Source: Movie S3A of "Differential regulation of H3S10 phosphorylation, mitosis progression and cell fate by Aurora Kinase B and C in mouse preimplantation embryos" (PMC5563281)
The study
The authors raise or lower the mitotic kinases AurkB and AurkC in part of the mouse embryo by injecting mRNA or siRNA, and test effects on cell division, on the pluripotency factor Oct4 and on cell fate.

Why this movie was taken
It is the representative control for a fluorescence decay after photoactivation assay. One blastomere of a late 2-cell embryo was injected with mRNAs for Oct4-paGFP (green, Oct4 fused to photoactivatable GFP) and H2B-mCherry (red, marks nuclei of the injected cell's daughters). At the 4-cell stage, a 405 nm laser switched on the paGFP in the nuclear region. Red and green overlap appears yellow; the grey image shows the embryo. Confocal z-series (2 µm sections) were taken every 10 min; the printed clock runs from 0.274 to 230.270 min. Scale bar 20 µm. Single panel.

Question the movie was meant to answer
How does the photoactivated Oct4-paGFP signal in the nucleus behave over about 4 h in a control embryo?

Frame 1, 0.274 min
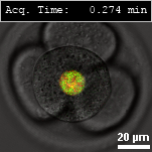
The embryo is at the 4-cell stage, with four blastomeres packed inside the zona pellucida. The one facing us descends from the injected 2-cell blastomere and carries H2B-mCherry on its chromatin. Its sister should carry the label too, but no second labelled nucleus is visible, probably because it lies outside this plane.

Oct4 is a DNA-binding pluripotency factor that shuttles between cytoplasm and nucleus, where it binds chromatin transiently or more stably. Only Oct4-paGFP molecules converted by the 405 nm pulse fluoresce, so the experiment follows a marked cohort while newly made, unconverted protein stays dark. Loss of nuclear signal will combine export, degradation and some bleaching, while retention is helped by chromatin binding and re-import. In earlier mouse embryo work, Oct4 kinetics differed between blastomeres and correlated with later lineage, which is why a control baseline matters before changing AurkB or AurkC.

Now the cell is in interphase: its nucleus is round, about 16 µm across and sharply bounded, with no condensed chromosomes. The activated Oct4 is strong throughout it and nearly absent from the cytoplasm, as expected just after nuclear-targeted activation. Oct4 and H2B overlap unevenly, which may reflect chromatin-rich and chromatin-poor regions, although noise contributes and this does not measure binding.

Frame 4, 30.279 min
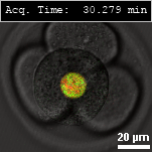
The blastomere keeps most of its marked Oct4 in the nucleus through the first half hour, so this cohort is not being rapidly emptied by export or degradation. The nuclear signal is still strong, with at most a slight shift toward H2B-mCherry, and the cytoplasm stays dark. Export cannot be excluded, because Oct4 leaving the nucleus would be diluted in a much larger cytoplasm and could be re-imported. Retention probably reflects efficient import plus some chromatin binding, but the merged signal cannot separate these.

The nucleus remains in interphase at about the same diameter, round and with no chromosome condensation, so any modest loss so far is not due to nuclear envelope breakdown. An H2B-rich, Oct4-poor patch near one nuclear edge recurs from 10 min onward, which makes pure noise less likely there and hints at a compact chromatin domain. The blastomere's slightly changed outline is probably a small shift or change of focus rather than division.

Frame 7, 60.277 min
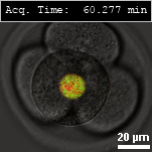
The nucleus is losing its marked Oct4 slowly: after an hour the cohort still fills it, about 5% dimmer than at 30 min, and the cytoplasm shows no matching gain. Gradual export diluted into the large cytoplasm, degradation or bleaching could each explain a loss this small. Much of the cohort outlasts very many rounds of Oct4 binding to DNA, which in embryonic stem cells lasts from about 10 to 150 ms by fluorescence correlation (PMC7089971), so retention probably depends on repeated rebinding and re-import.

A compact Oct4-poor domain about 4 µm across has formed or come into view part-way between the nuclear centre and its edge. It first stood out at 40 min, while the patch seen earlier at the very edge on the same side faded, so the two may not be one structure; a shift of the optical section could explain the exchange. Oct4 in the domain is roughly 45% below the nuclear average, whereas H2B is only slightly raised. A nucleolar precursor body or nucleolus, or condensed chromatin that holds little Oct4, are both possible. The nucleus keeps its size and smooth border, without condensed chromosomes, so the blastomere remains in interphase.

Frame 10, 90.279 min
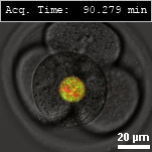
The nucleus still holds most of its marked Oct4 at 90 min, a further 7% or so dimmer than at 60 min, so this cohort's decay remains slow and the cytoplasm shows no visible gain. The balance has moved further toward H2B-mCherry. Continued translation of the injected H2B mRNA could add to such a shift, but the H2B signal is close to its level at 20 to 50 min, so most of the change since then is loss of fluorescent Oct4, by export, degradation or bleaching.

A second Oct4-poor domain has become distinct on the opposite side of the nucleus from the first, which persists at a little over 4 µm. It was faint at 70 and 80 min, so it may be a structure coming into the optical section, as the changed focus of the surrounding cytoplasm suggests, rather than newly compacted chromatin. H2B is only slightly raised in both. Several domains fit a set of nucleoli or chromatin clusters better than one special site. The nucleus keeps its size and smooth border without separate condensed chromosomes, so the blastomere shows no sign of entering mitosis.

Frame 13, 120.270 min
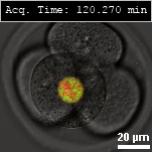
The nucleus has turned within its blastomere. Between 90 and 100 min the pattern of Oct4 and that of H2B both swung round by about 20° in the same direction, and by 120 min by about 30°, carrying the main Oct4-poor domain some 2.5 to 3 µm round toward the neighbouring blastomere whose cytoplasm is in focus. The cytoplasmic granules around the nucleus and the outlines of the blastomeres did not turn with it, so this is neither a roll of the whole embryo in the image plane nor just a new optical section. Nuclei are generally turned by cytoskeletal motors, but nothing here reports the cause.

The nucleus continues to retain most of its marked Oct4 at two hours, though this half hour brings one of the larger losses, about 10%, with H2B-mCherry almost steady. The injected cell's cytoplasm gains none visibly, which fits slow turnover or leakage plus bleaching rather than a burst of export.

One neighbouring blastomere now shows a very faint haze of H2B and Oct4 signal beside the shared border. It is probably the labelled sister, its nucleus starting to reach the imaged depth. The imaged nucleus stays round, its size unchanged, without individual chromosomes, so the blastomere remains in interphase.

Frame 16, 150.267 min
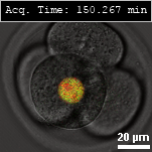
The nucleus still holds most of its marked Oct4 at two and a half hours, and the decline has been slight since two hours. The signal at 150 min is only about 2% below that at 120 min, within the scatter between time points, although the average over 130 to 150 min is about 6% below that over 100 to 120 min. The cytoplasm shows no visible gain, so there is still no sign of a burst of export. Slow leakage, degradation and bleaching remain possible; H2B-mCherry is steady, so it is not exaggerating the change.

The main Oct4-poor domain has stayed in nearly the same part of the nucleus since 120 min, so the turn of the nucleus has stopped. H2B there is now about average, so the domain is marked by missing Oct4 rather than by dense chromatin. The patches in the opposite half were less constant and are now reduced mainly to one small spot. They may lie at the edge of the optical section, since the focus also changed. The nucleus keeps its size and smooth border without condensed chromosomes, so the blastomere is still in interphase.

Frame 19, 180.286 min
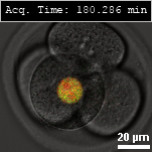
The marked Oct4 cohort declines further. After three hours it still fills the nucleus but is about 8% dimmer than at 150 min, more than the scatter of a few per cent between time points, while H2B-mCherry is unchanged. The injected cell's cytoplasm again gains no visible signal, so nothing suggests that export has accelerated, though degradation and bleaching cannot be told apart.

The main Oct4-poor domain has kept its place since 120 min and now looks rounder, about 5 µm across, with Oct4 still near half the nuclear average and H2B at about the average. That size matches late 4-cell mouse nucleoli, whose median volume of 64.5 µm³ (PMC3517311) corresponds to a sphere about 5 µm wide. A nucleolus would be expected to exclude H2B as well, as in embryonic stem cells (PMC7089971), unless out-of-focus or unincorporated H2B fills it, so the identity stays open. The small spot in the opposite half was indistinct at 160 min and is now a broader patch; its coming and going fits a structure near the edge of the optical section.

The nucleus stays smooth-edged, its size unchanged, without separate chromosomes. The blastomere therefore remains in interphase, as expected from the mouse 4-cell stage, which usually lasts much longer than three hours.

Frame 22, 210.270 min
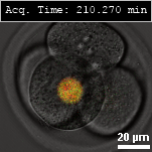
The blastomere's loss of marked Oct4 has slowed. At three and a half hours the nuclear Oct4 is about 4% dimmer than at 180 min, but H2B-mCherry has dimmed by about as much and the balance between them has not moved, so this step is at least partly a change of focus, as the slightly softer nuclear edge also suggests. A long-lived, mostly nuclear pool remains the simplest reading.

A second labelled nucleus is now coming into view in the neighbouring blastomere whose faint haze appeared earlier. Its H2B signal rose noticeably at 190 min and Oct4 rose with it, though both remain only a few per cent of the imaged nucleus. This cell is probably the other daughter of the injected blastomere, its nucleus below or above the plane; its Oct4 signal suggests that it was photoactivated too. The rise most likely reflects the embryo tilting or drifting, not new expression.

The main Oct4-poor domain persists in the same part of the nucleus but is smaller and less distinct, and the opposite patch has broken into small spots. The domain was also H2B-poor at 190 min, which fits a nucleolus better than dense heterochromatin, but only at that time point. The nucleus stays about the same size without condensed chromosomes, and Oct4 has not spilled out, so the blastomere remains in interphase.

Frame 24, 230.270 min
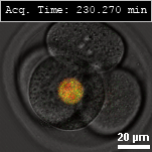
The nucleus reaches the end of the recording, nearly four hours after activation, still holding about two thirds of its starting Oct4 signal. No further loss stands out over these 20 min: both labels dipped together at 220 min and recovered, as expected from focus, and the Oct4 signal is again as strong as at 210 min while the cytoplasm remains dark. The decline is a consistent trend: Oct4 fell through most half hours up to 180 min while H2B-mCherry ended where it began, and it has almost levelled off since 190 min. This gives the embryo a slow-decay baseline, although a bleaching correction is still needed to turn it into a turnover rate.

The two Oct4-poor domains were hard to distinguish at 220 min but are clear again on opposite sides of the nucleus. Their return suggests that the fading at 210 min came from focus or noise rather than from the structures dispersing. H2B is about average in the main one, so it is not evidently dense heterochromatin. The probable sister nucleus is still faintly visible in the neighbouring blastomere. The border of the imaged nucleus is smooth and no chromosomes have condensed, so the blastomere has stayed in interphase throughout, and the retention was never interrupted by mitosis.

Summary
In a 4-cell mouse embryo, one blastomere in focus carries H2B-mCherry on its chromatin and a cohort of Oct4-paGFP made fluorescent at the start. Oct4 synthesised later stays dark, so the signal follows the original molecules. Oct4 is known to shuttle through nuclear pores and bind DNA transiently. Its persistence here probably reflects re-import, repeated binding and slow turnover.

At 0.274 min the cohort fills the nucleus strongly. Its signal is about 12% lower at 60 min, 26% at 120 min, 33% at 180 min and 36% at 230 min, almost level over the last 40 min. H2B-mCherry ends where it began. The injected cell's cytoplasm gains no visible signal. An Oct4-poor domain 4 to 5 µm wide is clear from 40 min. Between 90 and 120 min the nucleus turns by about 30° within its cell, carrying this domain along, then stays roughly in place. From about two hours, and more clearly from 190 min, a second, very faint labelled nucleus comes into view in a neighbouring blastomere, probably the sister. The imaged nucleus remains round, about 15 µm across, without condensed chromosomes. The blastomere therefore stays in interphase, and mitosis does not explain the loss.

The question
In this embryo, listed as the representative control, the photoactivated Oct4 loses about a third of its signal in almost four hours and remains largely nuclear. Because H2B-mCherry is nearly constant, the changing balance is mostly Oct4 loss rather than H2B synthesis or focus. In the companion movies, one embryo each and uncorrected, the loss read in the same way was about 68% with extra AurkB, 44% with extra AurkC, 34% after AurkB knockdown and 72% after AurkC knockdown, so the control is among the slowest.

The movie answers the question partly. It cannot separate degradation, bleaching and export, since exported Oct4 would be diluted below detection. One well-focused nucleus cannot show whether kinetics differ between blastomeres. Oct4 intensity summed through the z-series, with bleaching correction and several embryos, would complete the answer.

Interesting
1. A compact nuclear domain holds about half the average Oct4 (60, 120, 180, 230 min). H2B is slightly raised there up to about 90 min and about average later, so dense heterochromatin is not clearly shown. Its width matches late 4-cell nucleoli, which become fewer and larger during this stage, apparently by fusion (PMC3517311); the small Oct4-poor spots of the first half hour likewise gave way to one larger domain, although focus also changed. A nucleolus should lack H2B too, as in embryonic stem cells (PMC7089971), which leaves the identity open. Full z-stacks with nucleolar and H3K9me3 staining would test this.

2. The nucleus turns by about 20° between 90 and 100 min and about 30° by 120 min. Oct4 and H2B patterns turn together while cytoplasmic granules and cell outlines do not, so I am fairly confident that it turns within its cell. The cause is unknown; 3D tracking with and without actin or microtubule inhibitors would test it.

3. The nucleus keeps nearly the same diameter for four hours. It may already have reached its interphase size, with import balanced by export and turnover. I am fairly sure of the diameter, but not of the cause. Volume measurements from mitotic exit, with an S-phase reporter and import inhibition, would test it.

